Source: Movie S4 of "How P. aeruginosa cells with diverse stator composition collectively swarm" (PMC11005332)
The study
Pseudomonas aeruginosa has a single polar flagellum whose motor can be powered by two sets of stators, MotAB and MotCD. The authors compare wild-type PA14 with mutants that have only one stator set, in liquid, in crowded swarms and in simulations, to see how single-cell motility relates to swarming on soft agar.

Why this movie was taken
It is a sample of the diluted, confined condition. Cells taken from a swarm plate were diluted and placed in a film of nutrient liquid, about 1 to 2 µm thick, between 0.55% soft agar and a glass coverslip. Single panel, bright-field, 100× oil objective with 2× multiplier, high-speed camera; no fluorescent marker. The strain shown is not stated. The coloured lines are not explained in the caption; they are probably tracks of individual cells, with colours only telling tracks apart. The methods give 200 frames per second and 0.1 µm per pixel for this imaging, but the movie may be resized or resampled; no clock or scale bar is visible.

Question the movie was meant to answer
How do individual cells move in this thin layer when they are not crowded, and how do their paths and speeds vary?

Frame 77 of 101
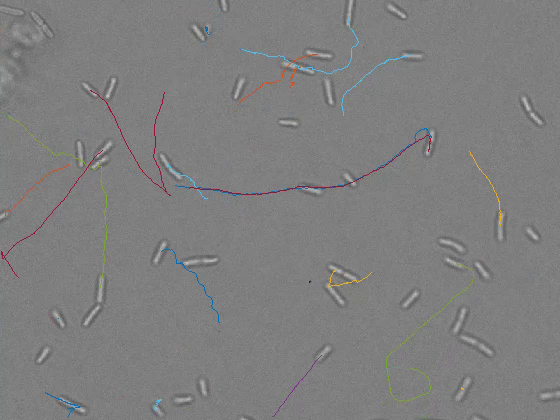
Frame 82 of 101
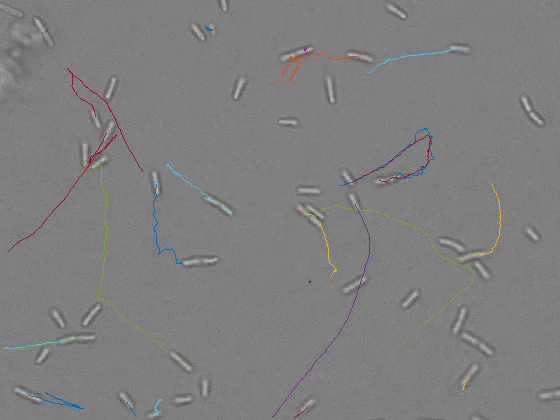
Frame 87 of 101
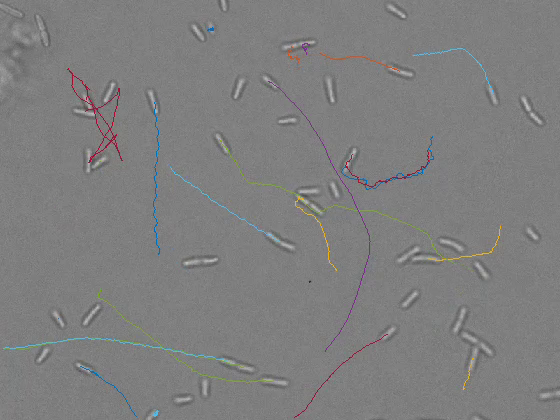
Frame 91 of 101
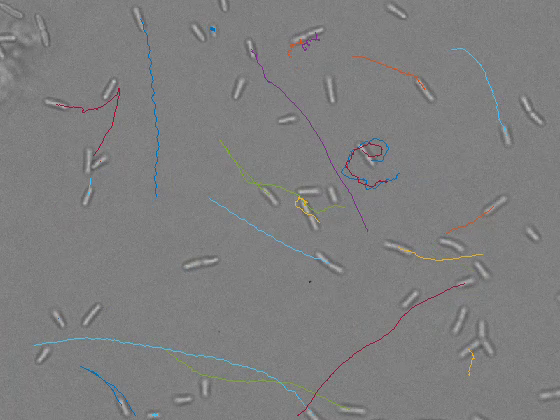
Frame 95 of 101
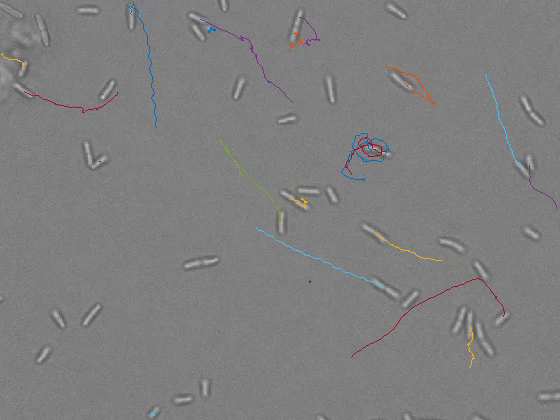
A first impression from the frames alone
Two points on the looping cell trace circles of unequal radius, suggesting an off-centre pivot rather than ordinary circular swimming. Seen: during the fast run (about frames 69-77) the two tracks on this cell nearly overlap. In the tight loops (about frames 89-98) one point traces a clearly wider ring than the other, then both run off together along nearly the same line. Geometry: a straight rod swimming tangentially around a circle should carry points symmetric about its middle on equal radii. Unequal rings mean that the body pivots about a point nearer one end, or slips sideways. Inference: one pole may have been transiently held, or the flagellum pushed at a large angle to the body. This separates the loops from simple wall-induced circling, which the notes leave open.

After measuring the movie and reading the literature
A looping bacterium swings its tail end wide
In one tight loop, one long swimming Pseudomonas cell turned about a point beside its front half, so its rear swept a wider ring than its front; what steered it was not tested.

Two limits come first. The flagellum cannot be seen in this movie, so the cause of the loop could not be tested. And the evidence is one cell in one tight loop.

What the first reader saw is real. The cell is long with a slight waist, and the tracker has put one point on each half, roughly a quarter length either side of the middle. In frames 89-92 the leading point traces a circle of 7.8 px and the trailing point one of 13.1 px, about nearly the same centre, or about 1.1 and 1.9 um if the field was resized from 800x600. I then fitted the body outline without using the tracks. In 4 of 4 steps through the loop, the centre of rotation projects onto the body 0.16-0.35 lengths ahead of the middle and lies 5-11 px to its side. The rear did swing wide.

The wider claim, that this sets tight loops apart from the cell's ordinary arcs, does not hold up. Two other sharp steps, 86-87 and 93-94, pivot near the middle, and one wide step, 77-78, pivots far forward. Sorted by radius, 7 of 9 sharp and 7 of 9 wide steps lie ahead of the middle, with medians 0.16 and 0.04, and a rank test gives about 0.4. An earlier p of 0.02 rested on groups chosen after the fact, and I withdraw it.

A pole held throughout fits badly: both ends moved at least 12.9 px in 3 of 4 steps. In the slow step 91-92 the front end moved only 3.8 px, so a brief hold remains possible. A free rod pushed at an angle from behind should pivot 0.167 lengths ahead; the rings give 0.15-0.19, but the outline values are mostly larger, and the thrust would have to be some 36-46 degrees off axis. I hold rear steering at about 50%. Friction near the front half and flexing at the waist remain open.

Among 3 other two-track cells, 1 shows more rear than front swing, weakly, and 2 do not, in mostly straight swimming. The survey of other cells missed the target cell and decides nothing.

The paper uses this movie for speeds only (Fig. 3E). Its supplement already assumes flagella off the body axis. The nearest paper I opened, PMC13188907, shows filaments swinging while a trapped body reorients. What is left as new is a pivot position for one loop: small, and of a known kind.

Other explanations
1. Loose friction or contact near the front half (agar or glass): about 15%. Also moves the pivot forward. For: loop centre stays within a few px for four steps; cell slows at 91-92; outline pivot is often further forward than L/6. Against: nothing direct.
2. Flexing at the division waist as the main cause: about 12%. Fitted bends run -11 to +17 degrees and change sign, also within the loop, so no steady kink; not excluded.
3. One pole held by pili or sticking: about 8%. It predicts a pivot at 0.5 L with zero sideways distance. Against: in 3 of 4 loop steps both poles moved >=12.9 px. For: in 91-92 the front pole moved only 3.8 px, so a brief hold is not excluded.
4. Ordinary wall-torque circling, body tangent: about 5% for this loop. Predicts equal rings and pivot at the middle. It is not separated from rear steering for the cell's other turns.
5. Tracking or fitting artefact: about 5%. Tracks jitter sideways by up to 3-5 px, mainly blue, but the outline gives the same sign. Remaining 5%: other causes.

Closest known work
Nearest opened: PMC13188907 (passages). P. aeruginosa in agar; stained filaments swing during pauses while the trapped body reorients. Same: flagellum at a large angle with body turning. Differs: body confined in a pore, no pivot position.
Source, PMC11005332: off-axis thrust assumed; no pivot.
PMC5711944 (passages): P. putida push, pull, wrapped; curvature attributed to wall torque.
PMC3909247 (passages): P. aeruginosa loops in 3D; cells as points.
PMC12205082 (passages): P. putida active turns in gel; no pivot in passages read.
PMC9021275, PMC5703839: abstracts in search only.
Not found in the open set: de Anda et al. 2017 (ACS Nano; searched), the likeliest earlier report of off-axis flagella. Qian et al. 2013 and Tian et al. 2022 seen only as citations.
Left as new: a pivot position for one unlabelled loop of one cell.

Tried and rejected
Contrast between sharp and wide turns of the same cell: withdrawn. It depended on grouping after the fact and on leaving out 77-78 (+0.64); sorted by radius p is about 0.4 (hand test on a check values).
Survey of other cells' sharp turns (102 turns): medians +0.08 (n=17), +0.07 (n=20), +0.07 (n=33), p=0.06-0.09, and -0.05 (n=31) for wide turns. It contains wrong links and reversals and picked up 0 turns of the target cell, so it failed its positive control and decides nothing.
Second cell, frames 14-19: rear SD 3.6 v front 1.1 px, but the front track sits near mid-body rather than at a symmetric point and fewer rows were read for it (36 v 60), so weak.
Free-length rod fit failed on overlay-covered bodies, replaced in a check. Loop area by hole filling failed.

